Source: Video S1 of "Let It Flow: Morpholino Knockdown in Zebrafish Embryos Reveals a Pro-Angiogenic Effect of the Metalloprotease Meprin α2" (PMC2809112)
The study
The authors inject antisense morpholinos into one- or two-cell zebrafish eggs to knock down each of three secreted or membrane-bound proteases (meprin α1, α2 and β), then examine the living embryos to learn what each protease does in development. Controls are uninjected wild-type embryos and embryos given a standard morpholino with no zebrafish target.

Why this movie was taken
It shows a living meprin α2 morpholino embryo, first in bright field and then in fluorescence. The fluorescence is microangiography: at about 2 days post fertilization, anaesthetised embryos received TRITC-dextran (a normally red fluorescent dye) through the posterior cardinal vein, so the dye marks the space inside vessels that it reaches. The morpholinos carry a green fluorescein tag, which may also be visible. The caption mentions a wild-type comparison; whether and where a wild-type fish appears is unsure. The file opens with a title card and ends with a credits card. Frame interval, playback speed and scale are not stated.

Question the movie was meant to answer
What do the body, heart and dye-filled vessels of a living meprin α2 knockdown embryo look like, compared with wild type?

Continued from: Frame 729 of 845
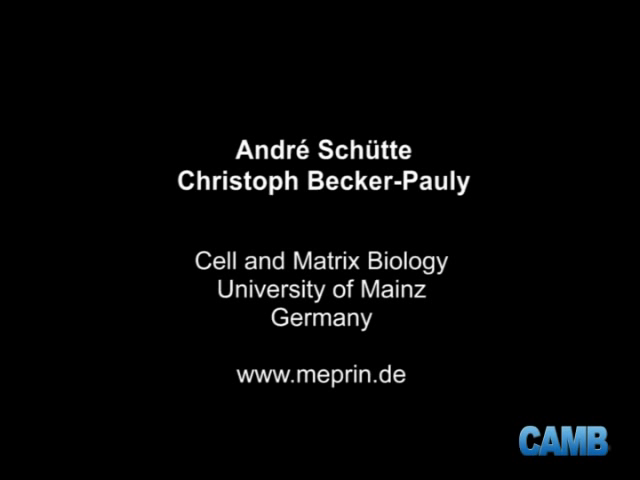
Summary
In a zebrafish embryo, the heart drives blood through the aorta, intersegmental vessels and veins, so TRITC-dextran fills whatever open lumens the flow reaches. The frame interval is unknown, so times are frame numbers.

In bright field (about frames 119–429), the meprin α2 knockdown embryo has a notochord, muscle blocks and pigment, so basic trunk formation succeeded. Its body is arched over a bulky yolk, with the tail bending ventrally. Apart from the zoom, only the contents of the pericardial bulge move, back and forth, as a beating heart would.

From about 429, cross-fading reveals dextran already in place. It lies in a crescent beside the yolk, a broad tail band with a ventral spot, and a faint axial line. The crescent's head-facing lobe narrows abruptly near 509, 593 and 649, probably also near 455, and refills between. As it narrows near 509 and 593, its neighbour brightens. The wild type fades in from about 529 as a still picture, with two axial vessels, regular intersegmental branches and head vessels. Labels complete by 597 name the knockdown line as dorsal aorta and the crescent as heart. Both fish fade out by 663. No dye or blood was seen advancing along the trunk.

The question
The movie answers partly. The knockdown embryo's body is curved, with a large yolk (frames 319–413). Its heart contracts, and its dye-filled heart region is a broad crescent with at least two lobes that fill in opposition. Its aorta is thin and interrupted, without a visible pulse, and its tail signal is broad and mottled. It shows no detectable intersegmental ladder and little head filling, whereas the wild type has both (551–651).

The difference in dye distribution is clear; its cause is not. A stopped heart is excluded, but missing vessels, closed lumens, weak or poorly directed pumping or a poor injection could each produce it. Rate and output cannot be judged: the picture refreshes only about every nine or ten frames, some stretches are held, and the wild type does not move. One knockdown embryo, a possibly older wild type, and no rescue or control morphant shown leave specificity untested.

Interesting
First, the knockdown heart signal spreads along the yolk instead of forming compact bright compartments as in wild type, and when its head-facing lobe narrows the dye appears to shift toward the yolk-flank side. This could be filling between chambers of a stretched, poorly looped heart, or backflow from a weak one; some dye may also lie in the venous inflow. Confidence that the region contracts is high, in which chamber is which low. A heart-muscle reporter with high-speed imaging would distinguish these.

Second, the tail holds a mottled band and a compact ventral spot while the trunk between tail and heart is nearly empty. This could be a dilated caudal plexus, fragile leaking vessels or an injection puncture. I am unsure which. An endothelial reporter, with dye injected at a different site, would separate them.

Third, small round bodies lie outside the yolk near the pericardial bulge (frames 123–413). They could be shed skin cells, escaped blood cells or debris; they hold their places while the heart region moves, and the movie shows no ongoing release. Confidence that they come from the embryo is low. Red-blood-cell and skin reporters, with a cell-death stain, in washed embryos would identify them.

